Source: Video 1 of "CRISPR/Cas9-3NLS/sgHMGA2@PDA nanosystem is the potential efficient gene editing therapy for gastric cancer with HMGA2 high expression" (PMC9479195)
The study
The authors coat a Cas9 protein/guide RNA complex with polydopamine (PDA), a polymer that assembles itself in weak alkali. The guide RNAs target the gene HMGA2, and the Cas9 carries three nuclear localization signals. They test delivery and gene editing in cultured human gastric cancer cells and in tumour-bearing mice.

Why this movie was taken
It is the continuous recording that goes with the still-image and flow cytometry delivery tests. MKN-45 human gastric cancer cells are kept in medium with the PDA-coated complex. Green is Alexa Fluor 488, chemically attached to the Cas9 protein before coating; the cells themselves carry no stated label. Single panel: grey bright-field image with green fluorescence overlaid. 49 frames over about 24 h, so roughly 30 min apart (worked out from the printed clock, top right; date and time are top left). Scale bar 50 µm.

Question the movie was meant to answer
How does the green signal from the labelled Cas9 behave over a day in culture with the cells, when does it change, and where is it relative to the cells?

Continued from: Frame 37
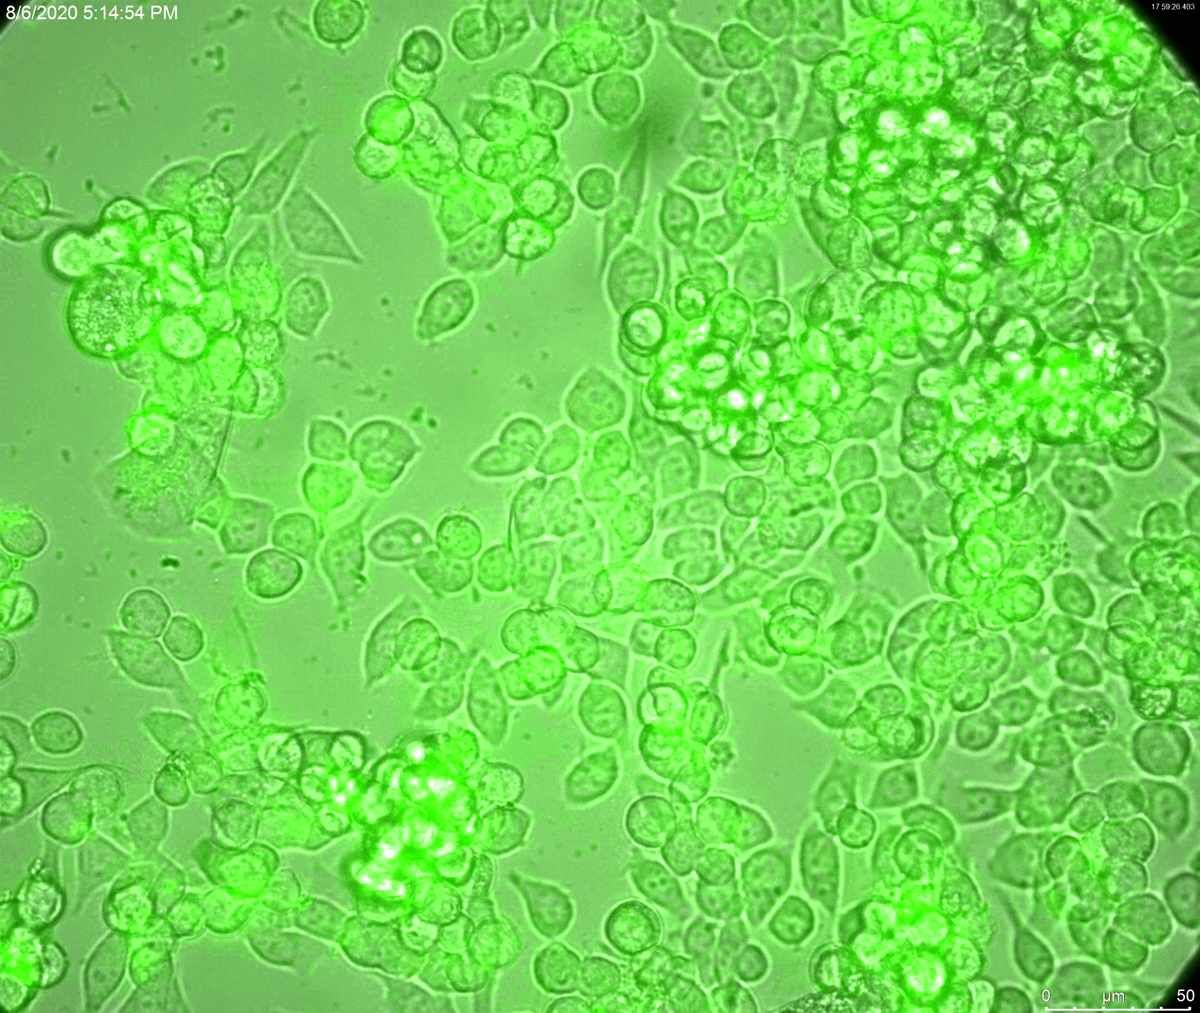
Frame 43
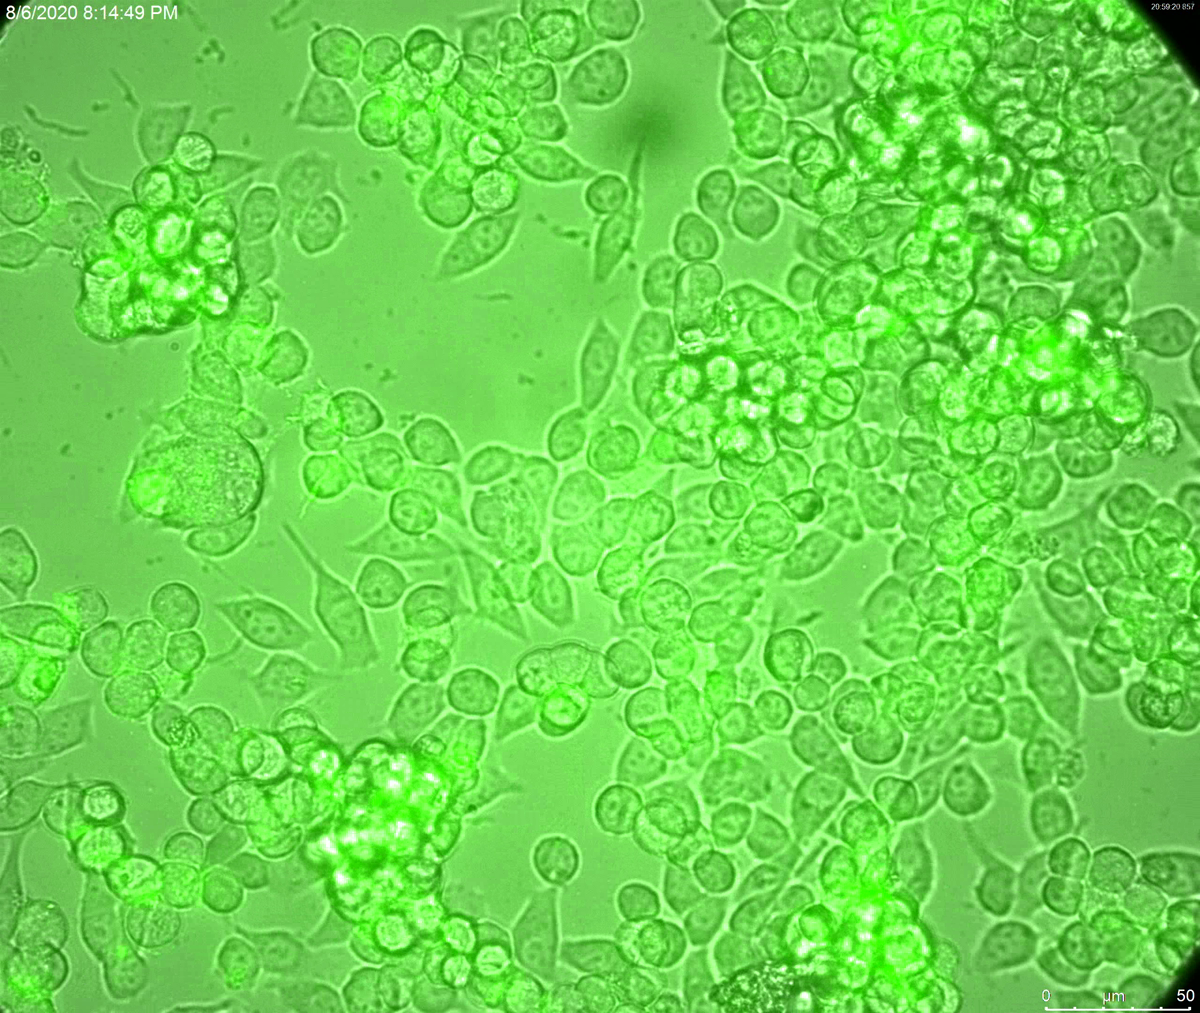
The cancer cells keep remodelling their contacts, while the Cas9 they carry stays patchy. The top group, compact three hours ago, loosens: its cells separate and spindle-shaped cells emerge at its edge, so its adhesions are reversible. The left aggregate tightens into a raised mass, probably as cell-cell adhesion and cortical tension pull it together.

Below it, the broad granular cell thickens along its margin over about two and a half hours, then rounds within the last half hour into a dome roughly 45 µm wide, probably by actomyosin contraction. The strong Cas9 patch at its side belongs to the small rounded cell overlapping its edge, whose own outline stays visible for most of the interval. The granular cell itself carries only fine speckles, consistent with surface or endosomal complex.

Near the lower-left aggregate, a Cas9-bearing cell with ragged processes joins rounded neighbours over one to two hours, leaving signal at their contacts, consistent with sticky surface complex. Nearby spindle cells with clear nuclei stay dim, so loading remains uneven and nuclear delivery undemonstrated.

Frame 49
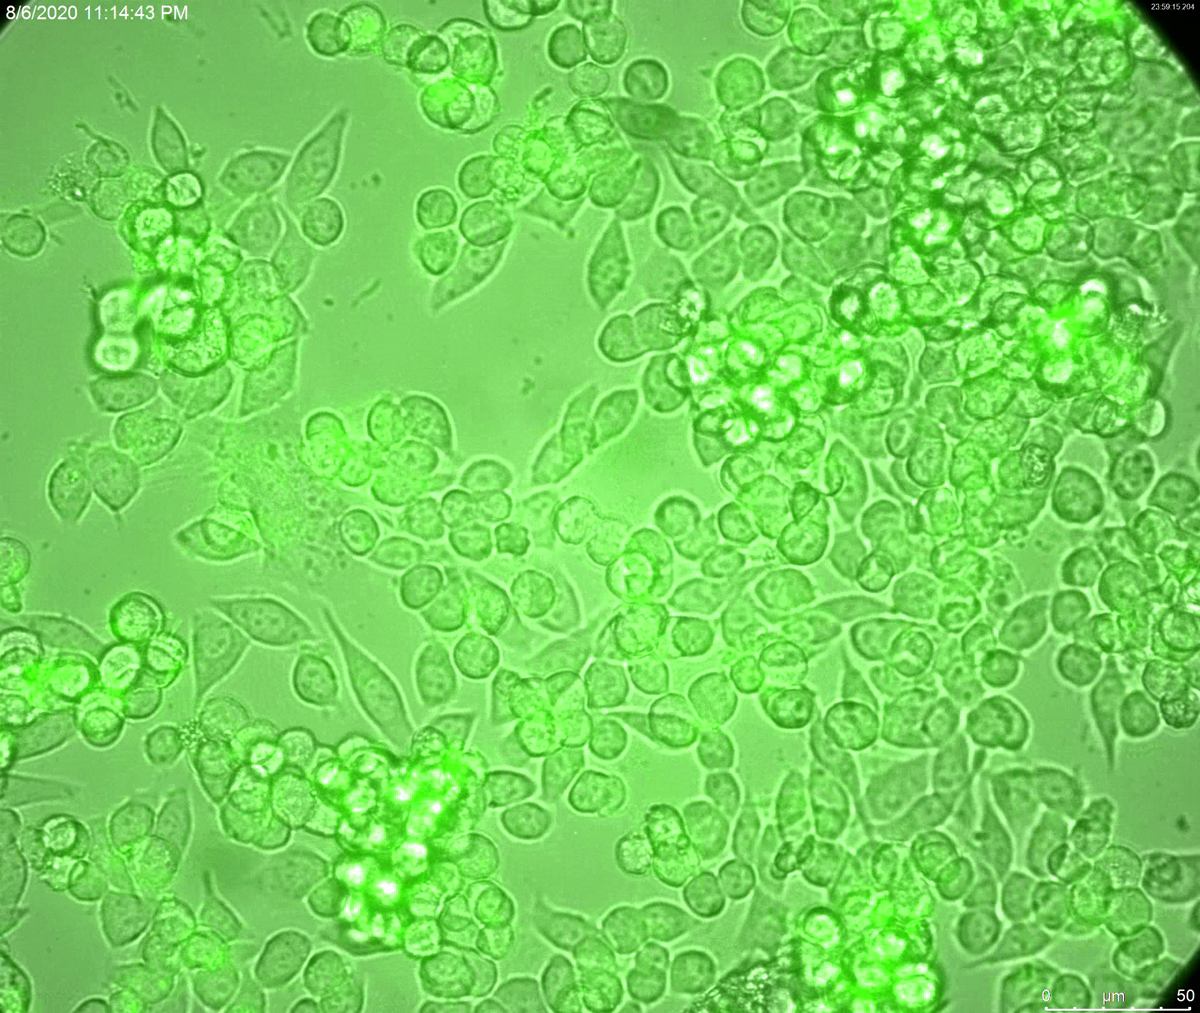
The cancer cells end the day still remodelling, with Cas9 held mainly as patches on or in them. The broad granular cell flattens again over one to two hours into a thin, ragged-edged sheet with faint speckles, so its retraction was reversible. The signal-rich rounded cell overlapping its edge becomes beaded and bright at about 90 minutes, then flattens or disperses and dims over a neighbouring spread cell. It may have blebbed or begun to die, and the movie cannot tell whether its cargo passed to either neighbour. The left aggregate loosens as flatter cells spread from its flank and base, probably as substrate adhesion outcompetes cohesion.

The top group splits in the last hour or so, and both parts retain signal. At the left edge, Cas9-bearing cells round up together, while the deposit in the right-hand mound stays among the same stacked cells.

General brightness falls late in the interval over cells and medium alike, so it does not show Cas9 loss. The lead of cells over medium stays about level, although display saturation could hide a further rise. Across the day, Cas9 shifts from mostly extracellular clumps to uneven cell association. Spread cells with visible nuclei remain dim, so the movie supports binding and probably endocytosis, but does not show endosomal escape, nuclear entry or editing.

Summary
Labelled Cas9 moves from clumps outside the MKN-45 cells to uneven patches on or in them. The polydopamine coat probably makes the complex sticky, so it aggregates in medium and adheres to membranes, where endocytosis could follow.

At 0 h most signal lies between cells or against their edges. By 3 h most spread cells have rounded up. They spread again by 6 h, and one is seen to spread onto a clump at 3.5 h and carry it over its body by 5 h. From 6 to 12 h cells gather around deposits, holding Cas9 at their contacts, and one cell migrates about 35 µm with its signal. By 15 h another has carried a patch nearly 60 µm. From 15 to 24 h groups repeatedly merge, separate and re-spread, so their cell-cell and substrate adhesions stay reversible.

Signal ends patchy, strongest in raised aggregates and rounded groups and weak in many spread cells. Continued migration argues against widespread acute toxicity, although a few granular, blebbed cells are probably dying.

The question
The movie answers this partly. Cas9 is mostly extracellular at 0 and 3 h, becomes cell-associated in patches by 6 h, and is more widely associated by 12, 18 and 24 h. Signal over cells first exceeds that over medium between 3 and 6 h, grows until about 17 to 20 h, and is roughly level afterwards. The clump captured between 3 and 5 h, and patches that travel with cells between about 9 and 15 h, are the best evidence for firm binding or uptake.

The amount delivered is unclear. Cell-free medium also brightens, slightly by 3 h and strongly from 6 to about 20 h, and video compression turns that rise into steps. Stacked cells saturate the display, and saturation may contribute to the late plateau. A two-dimensional overlay cannot separate surface from interior. Spread cells with visible nuclei show no distinct nuclear enrichment through 24 h, so endosomal escape, nuclear entry and editing remain undemonstrated here. The paper's second movie, a rotating three-dimensional view titled as nuclear entry, has no time course that would link it to these events.

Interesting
First, the cells round up by 3 h and re-spread by 6 h. This could be a handling or temperature response, or a transient reaction to complex. The event is clear but its cause is not. Untreated, coat-only and uncoated-Cas9 controls on the same stage would separate these.

Second, aggregates and rounded groups carry more signal than many neighbouring spread cells. Sticky complex may bridge membranes, or weakly attached cells may bind more. My confidence is low to moderate, because thickness adds brightness and the aggregates are saturated. Confocal stacks with a membrane dye, surface-signal quenching and uptake at 4 °C versus 37 °C would test it.

Third, an unusually large granular cell near the left aggregate spreads, retracts into a dome about 45 µm wide near 21 h and flattens again by 24 h. A similar granular sheet lies along that aggregate from 0 h, so it is probably a long-lived resident. It could be a polyploid giant cancer cell, a fused cell or a senescent one. The shape changes are fairly certain, but its identity is a guess. DNA and membrane staining, with lineage tracking, would test it.

